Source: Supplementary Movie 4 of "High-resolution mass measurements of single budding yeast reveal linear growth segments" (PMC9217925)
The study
The authors adapt a cell balance ("picobalance") to follow the total mass of single budding yeast cells, Saccharomyces cerevisiae, in culture medium at 30 °C while imaging them. A cell is stuck to the free end of a tiny concanavalin A-coated cantilever; added mass lowers the cantilever's resonance frequency.

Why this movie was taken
It combines weighing with fluorescent cell cycle markers in one haploid cell. Left, top to bottom: composite of DIC (grey) with both markers; Whi5-mKOκ alone (magenta in the composite; nuclear signal marks G1); Myo1-mKate2 alone (cyan; marks S/G2/M). The dark strip is the cantilever, about 16 µm wide. Right: mass (pg) against time; grey dots are single measurements ("sweep mode", lasers off about 20 s between measurements), red line is a 350 s moving average. The bar above the plot shows the assigned phase, magenta G1 and cyan S/G2/M. About 2 min per frame, 0 to 258 min. The printed scale bar reads 5 µm, but the related figure gives 10 µm, so treat scale with caution.

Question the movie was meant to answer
How do the cell's mass, shape and marker signals change over time, and how do they relate to each other?

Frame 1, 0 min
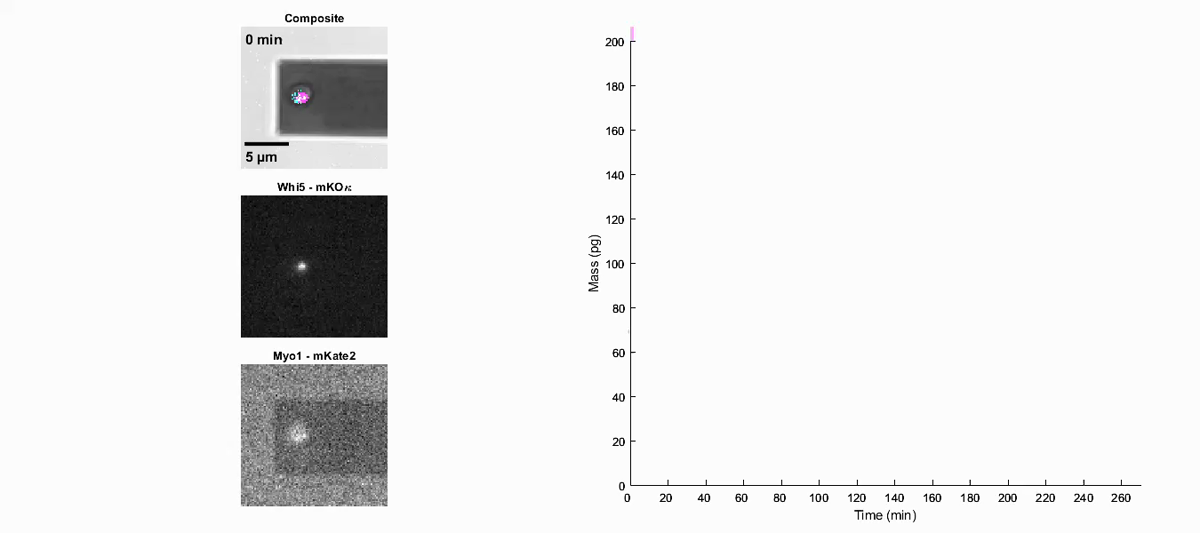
This single haploid budding yeast cell is in G1, before Start, the point of commitment to division. Whi5-mKOκ is concentrated in one compact spot inside the cell, as expected for the nucleus. From other work, nuclear Whi5 holds the transcription factor SBF on the G1/S genes in check. As the cell grows, G1 cyclin-Cdk1 phosphorylates Whi5 and drives it out of the nucleus, which releases the genes for budding and DNA replication.

Myo1, the type II myosin heavy chain, normally assembles as a ring at the bud neck around the time of budding and constricts at cytokinesis. Here Myo1-mKate2 gives only a weak, diffuse glow over the cell, with no ring or neck band; some of it is probably autofluorescence or bleed-through. The cell is round with no visible bud, which fits the G1 assignment. It is about 5 µm across, judged against the 16 µm cantilever rather than the doubtful scale bar.

The cell sits near the cantilever's free end, presumably held by concanavalin A binding its wall mannans. Growth adds water, protein and wall material, and the balance weighs the total, including any bud that stays attached. No mass is plotted yet. The experiment asks whether the cell gains mass steadily or changes pace as it passes Start, buds and divides.

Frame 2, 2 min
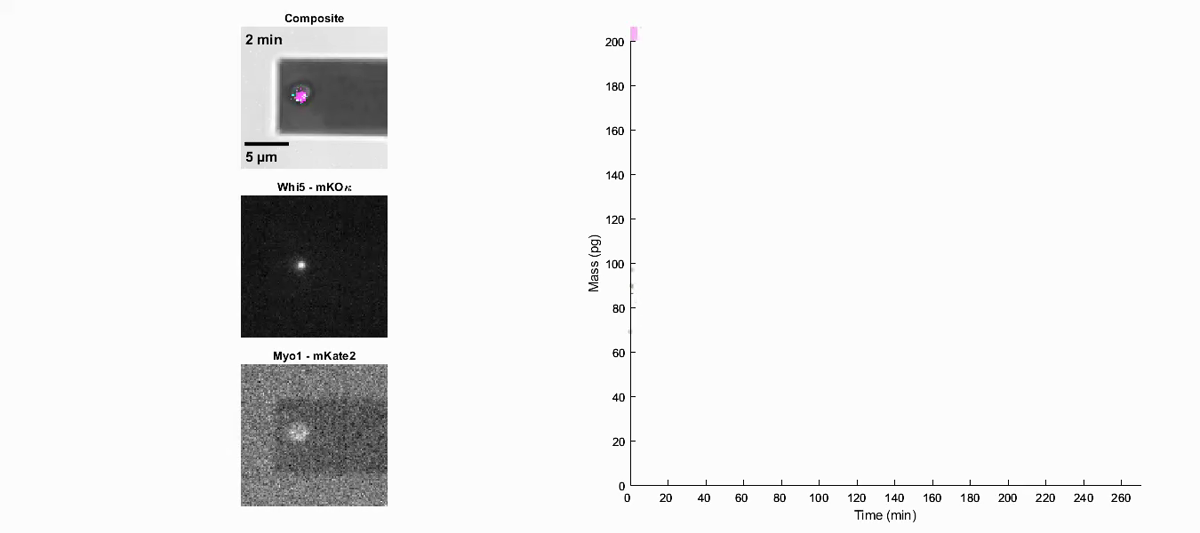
The cell is still in G1 and shows no sign of passing Start. Whi5-mKOκ remains in one compact nuclear spot, about as bright as before, so Whi5 export has not visibly begun and SBF is probably still restrained. The cell stays round without a bud, and Myo1-mKate2 is still a weak, diffuse glow with no neck ring. Its smaller share of the composite is within the noise of such a faint signal, so it does not show loss of myosin.

The first mass readings appear as a few faint points, roughly 70 to 100 pg. A yeast cell that takes on the order of 1.5 hours or more to double would gain only a pg or two in 2 min, so this spread is probably measurement scatter, and no growth rate can be read yet. The range is plausible: a 5 µm sphere only slightly denser than water would weigh about 70 pg, and a 5.5 µm one over 90 pg.

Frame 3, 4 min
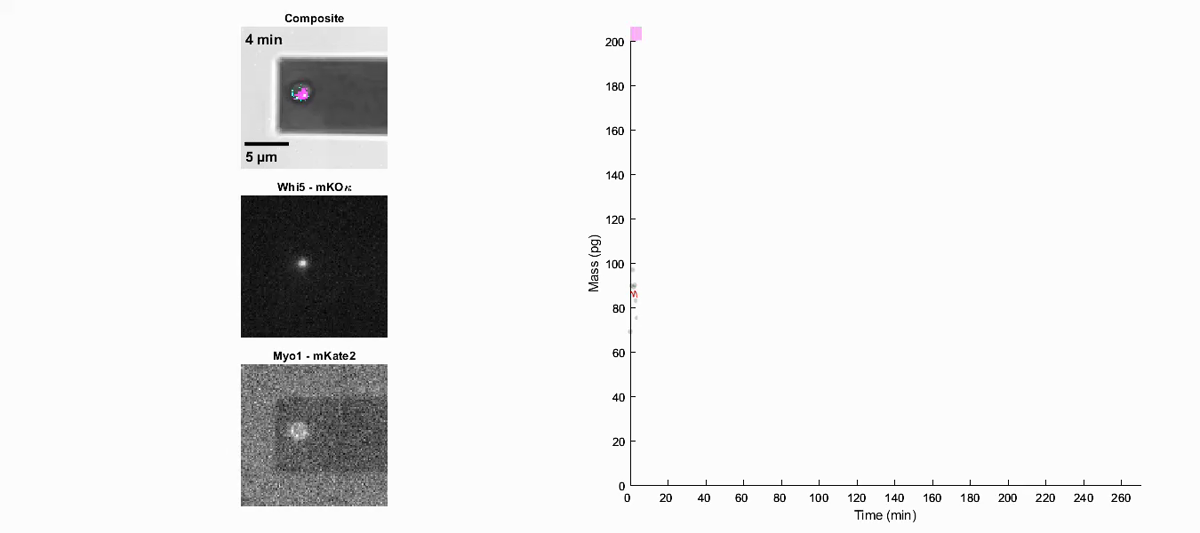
The cell remains in G1 and has not visibly moved toward Start. Whi5-mKOκ still forms one compact nuclear spot, with no clear fall in brightness and no visible spread into the cytoplasm. Most Whi5 therefore probably still sits in the nucleus, with G1 cyclin-Cdk1 activity too low to drive it out. The cell is still round and unbudded. Myo1-mKate2 looks slightly patchier and brighter toward the cell's edge, but this is close to the noise and forms no neck ring, so it is not evidence of myosin assembly.

The moving average now appears, giving a first estimate of the cell's mass of about 86 pg. At a typical yeast density of about 1.1 g/ml, that matches a sphere about 5.3 µm across, in line with the size judged from the cantilever. Single readings still scatter by 10 pg or more and cover less time than the 350 s averaging window, so the small wiggles in the line do not show the cell gaining or losing mass.

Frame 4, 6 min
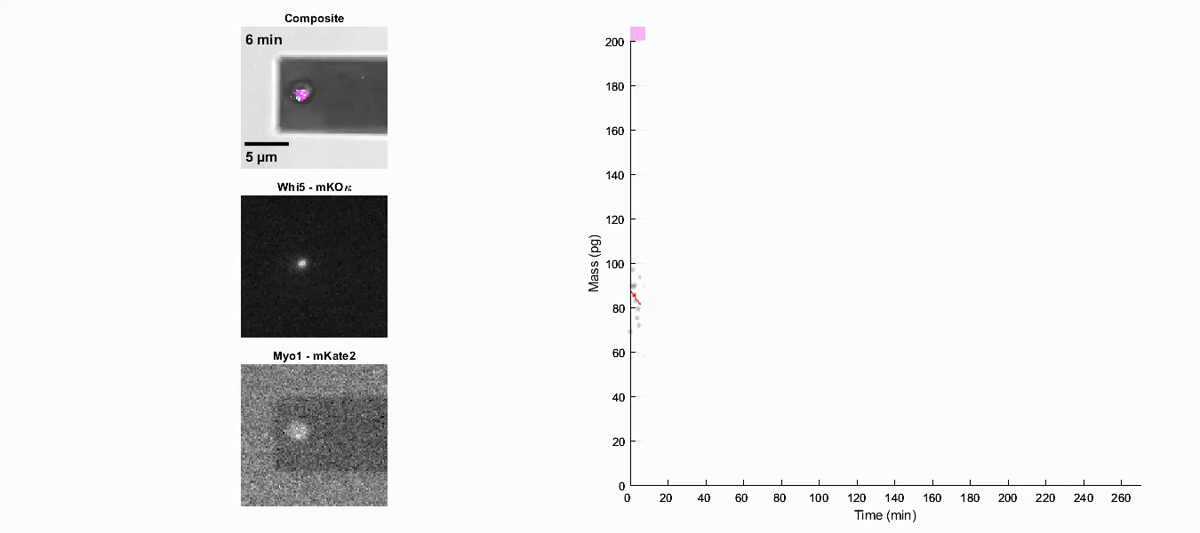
The cell is still in G1 with Whi5 held in the nucleus. Whi5-mKOκ keeps its compact spot, and any slight dimming since 4 min is no larger than the flicker between frames, so it does not show the start of export. The cell remains round and unbudded, and the edge patches of Myo1-mKate2 noted at 4 min have not persisted, which supports reading them as noise.

The moving average slopes down from about 86 to 82 pg, but this is probably not the cell losing mass. The readings still scatter between about 70 and 100 pg, and the record has only just reached the length of one averaging window, so a few low values can tilt the line. A real loss of 4 pg in minutes would most plausibly be water leaving the cell. That would shrink its diameter by only about 2%, too little to see here, so a small osmotic adjustment cannot be excluded.

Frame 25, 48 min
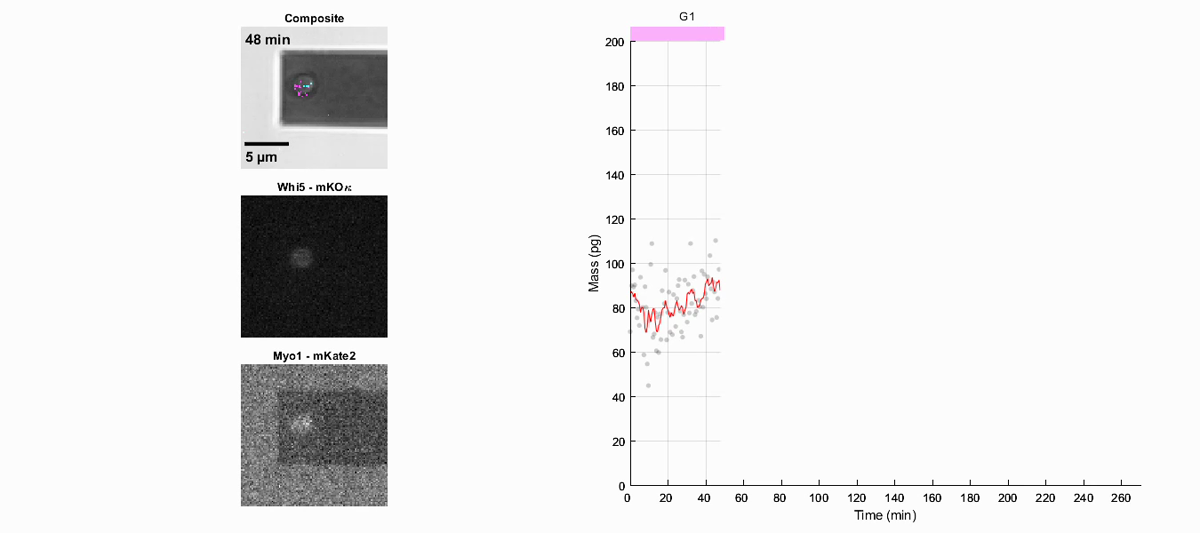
The cell is passing Start: Whi5-mKOκ has left the nucleus and now fills the cell as a dim, even glow. The nucleus kept about eleven times the cytoplasmic signal until 28 min, apart from slow dimming that is probably bleaching. It then lost Whi5 over roughly 16 min, to about sixfold at 38 min and fivefold at 44 min, and the spot dispersed between 44 and 46 min. The cytoplasm brightened meanwhile, and bleaching cannot do that, so this is export. A slow start with a fast finish fits the known feedback in which freed SBF makes more G1 cyclin, and Cdk1 then phosphorylates the remaining Whi5. In other work, Start fires when phosphorylated Whi5 reaches a threshold (PMC4378612).

Budding has not visibly followed: the cell is still round. Myo1-mKate2 looks slightly patchy on one side, possibly early assembly, but is too near the noise to call a ring. The bar still assigns G1.

The averaged mass dipped to about 70 pg near 10–15 min, partly through very low readings, then climbed to about 90 pg. A straight line through the readings since 15 min gives roughly 0.3–0.5 pg/min, suggesting the cell grew before Start, but single readings scatter by about 14 pg, so the rate is poorly fixed.

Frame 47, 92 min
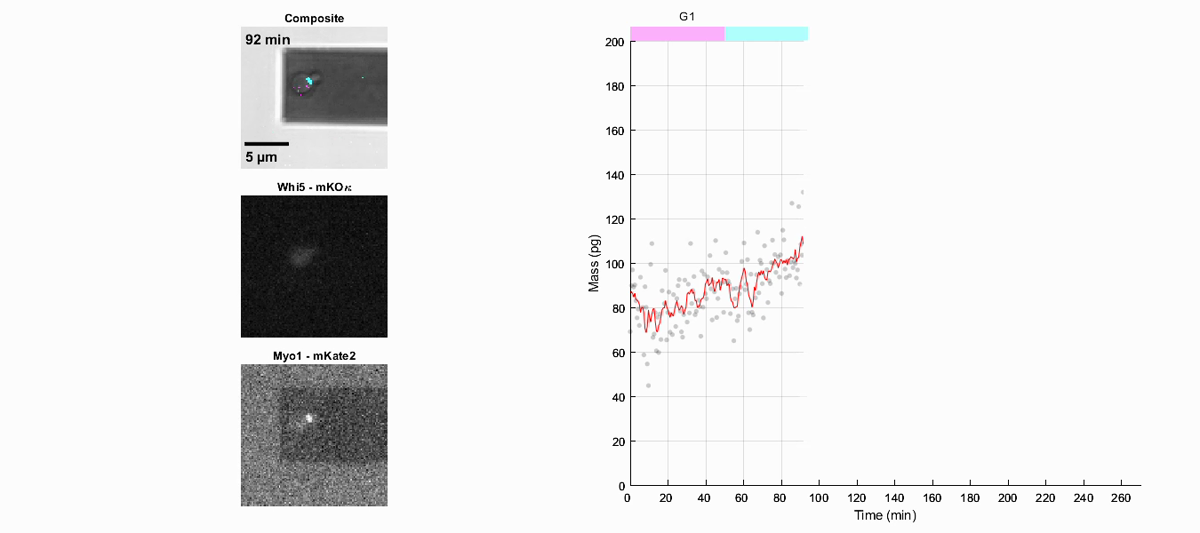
The cell is now in S/G2/M and growing a bud. Myo1-mKate2 assembled first: a focus appeared at the cell edge by 50 min, within about 4 min of the Whi5 spot dispersing, and reached full brightness by about 60 min. A bud became visible at that same site only around 74–80 min, roughly 30 min after Whi5 left. This order fits other work in which Myo1 goes to the presumptive bud site and then stays at the neck (PMC7710916), although a bud below the resolution could have been there earlier. The faint Myo1 patch at 48 min lay on this side, so it was probably early assembly. By 92 min the bud is roughly 2–2.5 µm across and the Myo1 spot, probably a ring blurred below resolution, sits at the junction.

Whi5-mKOκ remains dim and spread through the mother, extending into the bud, consistent with Cdk1 keeping it out of the nucleus. The bar switches phase at about 50 min, when Myo1 gathers.

The averaged mass dips near 55 and 65 min, probably scatter, then reaches about 100 pg by 80–90 min. The last jump to about 111 pg rests on a few high readings. The gain of about 10 pg since 48 min roughly matches a bud this size, fitting the known targeting of secretion along actin cables into the bud. Growth therefore continues after Start, with no clear change of pace yet.

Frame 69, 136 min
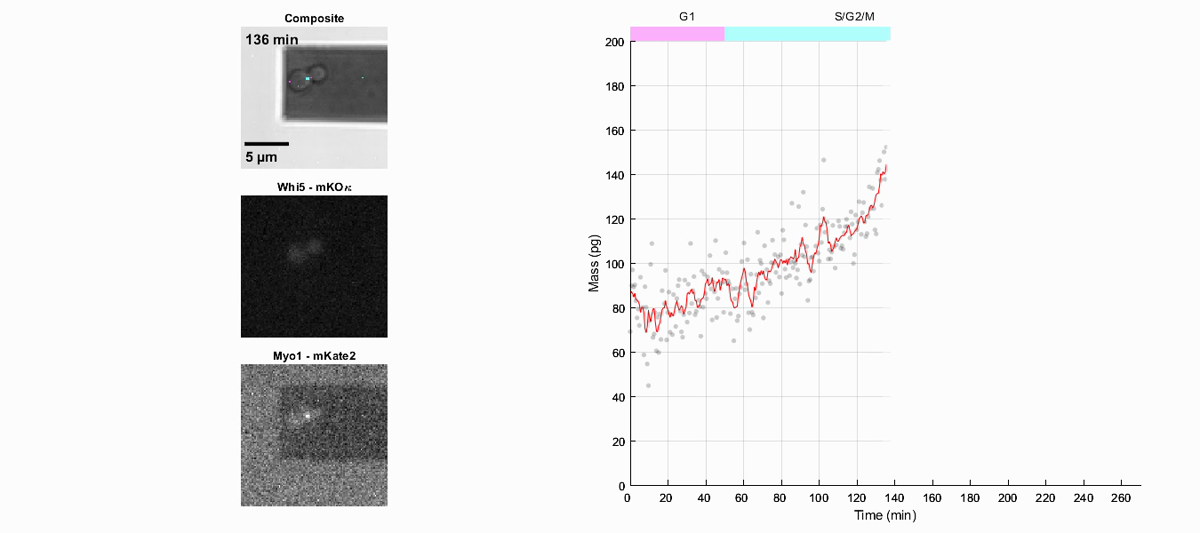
The cell is late in S/G2/M, and its growth has gone mainly into the bud, now about 3.5–4 µm across while the mother stays near 5 µm. Myo1-mKate2 remains at the neck, but its spot has faded and narrowed gradually since about 70 min. Constriction is an unlikely cause, because in other work the Myo1 ring contracts in about 8 min (PMC2701927), whereas this fading took about an hour. Bleaching, or less myosin at the neck, explains it better. Whi5-mKOκ is still dim and diffuse in both mother and bud, with no nuclear spot. Mitotic exit, when falling Cdk1 activity lets Whi5 return, is therefore not yet visible.

The peak near 92 min fell back to about 97 pg, confirming it as scatter, and another near 103 min did the same. Averaged mass then reached about 120 pg by 125 min, a trend near 0.5 pg/min, similar to late G1 or slightly faster. A bud this size adds roughly 25–35 pg, so the bud accounts for most of the gain. The last climb, to about 143 pg by the end, rests on several consecutive high readings, but the cell does not visibly enlarge to match, so it may not be growth.

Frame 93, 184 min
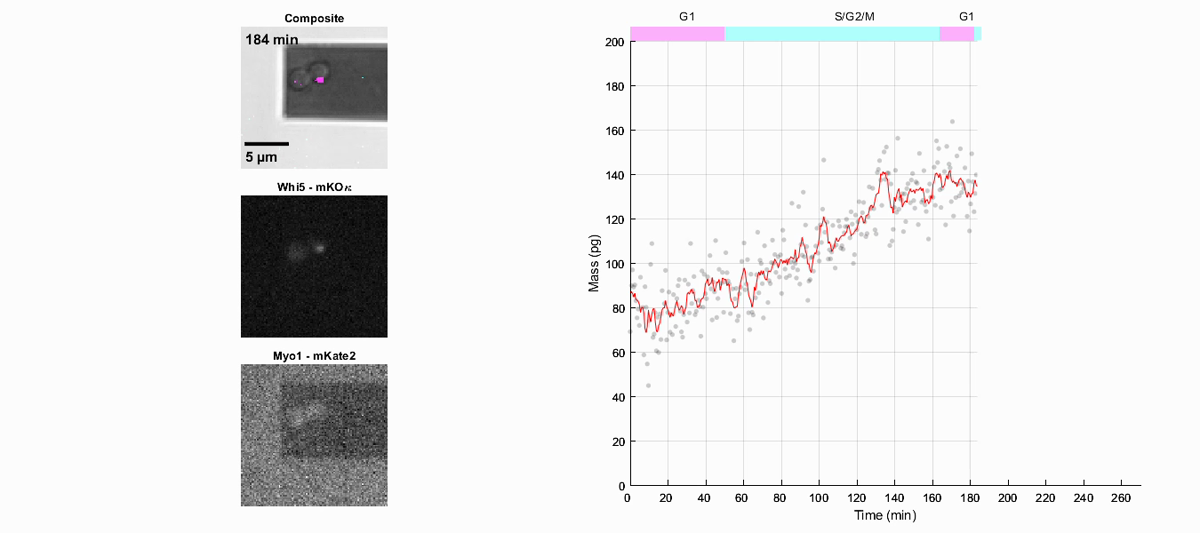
The cell has exited mitosis and divided into two cells that still sit together, and their cycles have now separated. Whi5-mKOκ was diffuse until 162 min and returned to two nuclei, one in the mother and one in the former bud, at 164–166 min, as expected once mitotic exit lowers Cdk1 activity. The Myo1-mKate2 neck spot stayed steady until about 168 min, then faded to the cell background by about 176 min. Whi5 re-entry thus came first and ring loss followed within minutes. The 8 min fade matches the contraction time of the Myo1 ring in other work (PMC2701927), so cytokinesis probably fell in this window, although the narrowing itself is below resolution.

The mother then passes Start first: its Whi5 spot disperses between about 176 and 182 min, while the daughter keeps Whi5 nuclear through 184 min. The bar, apparently following the mother, gives it only about 18 min of G1. Other work finds Whi5 nuclear only briefly in mothers, and attributes the daughter's delay to its smaller birth size and to Ace2/Ash1 repression of *CLN3* (PMC2756959).

The 143 pg climb fell back to about 125 pg by 140 min, so much of it was scatter. Combined mass then stays near 130–140 pg, with no measurable slope from 140 to 182 min, suggesting slower growth around division. The daughter still widened from about 3.9 to 4.6 µm after 136 min, however, so growth has probably not stopped.

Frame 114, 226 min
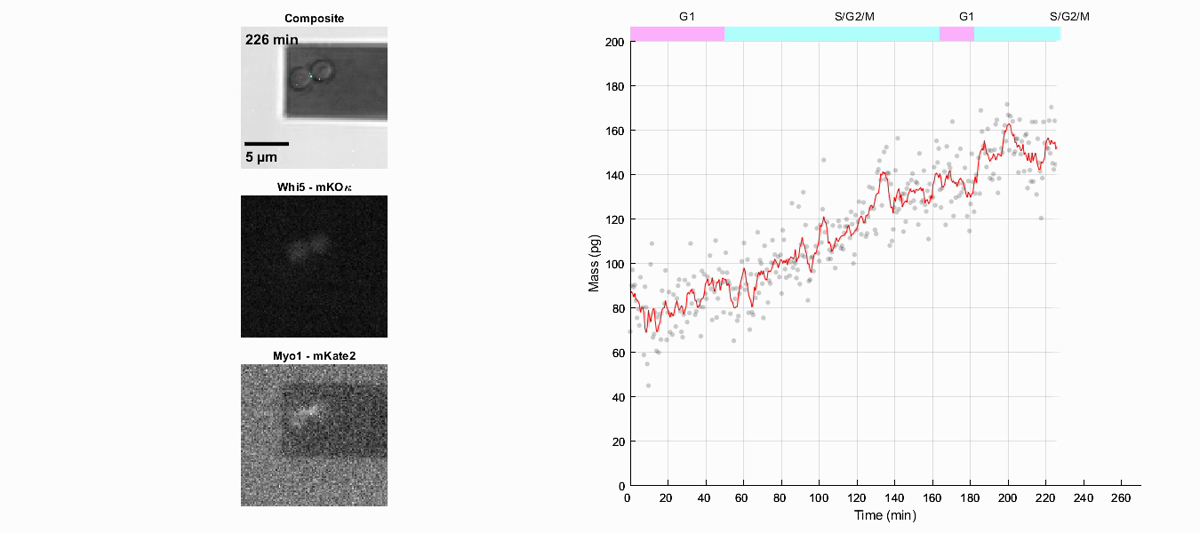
Both cells have now passed Start. The daughter kept its nuclear Whi5 spot until 198 min, then lost it by 204 min, and Whi5-mKOκ stays dim and even in both cells through 226 min. The daughter therefore left G1 about 20–25 min after the mother, probably once growth and rising G1 cyclin raised its Cdk1 activity enough. Its Whi5 was nuclear for nearly 40 min, against about 16 min in the mother. The daughter also reached about 4.8 µm across, slightly larger than at birth, so it grew while waiting.

Myo1-mKate2 is brighter than at 184 min on the mother's side of the contact from about 208 min and at the contact itself from about 220 min. Its shape shifts between frames, so this only suggests new assembly. The place would fit the axial pattern of many haploid strains, which bud beside the last division site. No new bud is clearly resolved about 45 min after the mother's Start; one could lie above, below or between the cells.

Combined mass climbs from about 133 to 155 pg near 183–188 min, too fast for growth alone, then fluctuates around 143–162 pg. The higher level persists, so net growth has continued and the earlier plateau is weak evidence for slowing at division.

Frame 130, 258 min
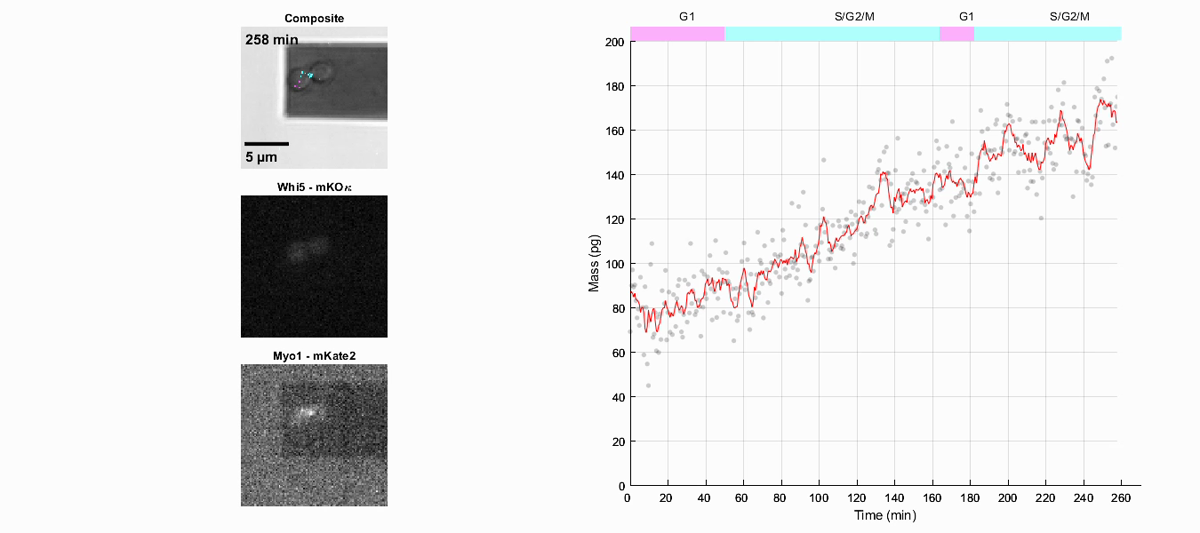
The mother and daughter both remain in S/G2/M and are assembling new Myo1 structures. A bright Myo1-mKate2 focus appears at the contact between the cells at about 228 min and persists to the end. A second, fainter focus lies about 1.7 µm away, near the mother's edge on the same side, and recurs from 230 to 258 min. Since both cells have passed Start, two foci would fit one new neck ring per cell, but which focus belongs to which cell cannot be decided. A new bud is still not clearly resolved. The first cycle showed one about 30 min after Whi5 left, and the mother is now about 76 min past its second Start, so a bud may be hidden above, below or between the cells, or budding may be slower this time.

Whi5-mKOκ stays dim and spread through both cells, so mitotic exit is not visible. The mother's first S/G2/M lasted about 114 min, so its second is probably unfinished.

Combined mass swings between about 142 and 174 pg and ends near 165 pg, roughly twice the starting value. Net growth thus continues through both cycles. The trend since 182 min, about 0.2 pg/min, is no steeper than in the first S/G2/M although two cells are now being weighed, but this scatter hides any modest change of pace.

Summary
A budding yeast cell commits to division when G1 cyclin-Cdk1 drives Whi5 out of the nucleus. It then directs growth into a bud, separates it by cytokinesis and resets Whi5 after mitotic exit. Those mechanisms come from other work. Here the cell held Whi5-mKOκ in its nucleus until about 28 min, lost it gradually, and had no spot by 46 min. The bar switches to S/G2/M at about 50 min.

Myo1-mKate2 gathered at the cell edge by 50 min, and a bud appeared there at 74–80 min. The bud kept growing while the mother kept its size. Whi5 re-entered both nuclei at 164–166 min, and the Myo1 neck signal faded from 168 to 176 min, consistent with mitotic exit followed by cytokinesis. The mother passed Start again at about 180 min and the daughter at 198–204 min. Myo1 gathered again near their contact from 228 min, in two foci, but no new bud was resolved.

Averaged mass rose from about 86 to 165 pg, the later values including both attached cells.

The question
The movie answers this partly. The link between markers and shape is clear: nuclear Whi5 accompanies the round, unbudded cell, its export precedes first the Myo1 focus (by about 4 min) and then the visible bud (by about 30 min), and its return just precedes loss of the Myo1 neck signal. Mass rises through G1 and S/G2/M, and most of the gain to 136 min is explained by the bud. Division brings no drop because both cells stay on the cantilever.

Whether growth rate changes with phase remains unclear. Fitted rates are about 0.3 pg/min in the first G1, 0.5 in S/G2/M, near zero from 140 to 182 min and 0.2 afterwards, but single readings scatter by about 14 pg. A straight line fits the whole record slightly better than a single exponential, so two cells together do not clearly gain mass faster than one. One drifting, noisy lineage cannot settle linear, exponential or phase-dependent growth.

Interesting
1. The daughter left G1 20–25 min after the mother, whose second G1 lasted only about 18 min. The first observed G1 lasted at least 46 min, so the founder may itself have been a new daughter, or slowed by handling. The order is well supported, the cause is not. Comparing *ace2* or *ash1* mutants, and staining the founder's bud scars, would test this.

2. Combined mass stayed near 125–140 pg around division, then rose about 20 pg near 183–188 min and stayed higher. Another cell of this study (Supplementary Movie 1, less noisy) also levelled off for roughly 10 min soon after its S/G2/M ended, so a pause is plausible, perhaps while secretion turns to the septum. Against it, the daughter here kept widening. Confidence is low, because noise or cantilever drift could do the same. Aligning many cells at cytokinesis, with volume measurements and an empty cantilever, would test it.

3. The lineage took some 200 min or more to double its mass, and its first S/G2/M lasted about 114 min, slow compared with rapidly growing yeast. The cell of Supplementary Movie 1, shown without fluorescence, spent about 130 min in S/G2/M, so excitation light need not be the cause; medium or attachment could be. In the second cycle a bright Myo1 focus came about 48 min after the mother's Start, against about 4 min in the first, which might mean accumulating stress, or that this focus belongs to the daughter. The slowness is fairly certain, its cause is not. Varying laser dose and comparing unattached cells would help.

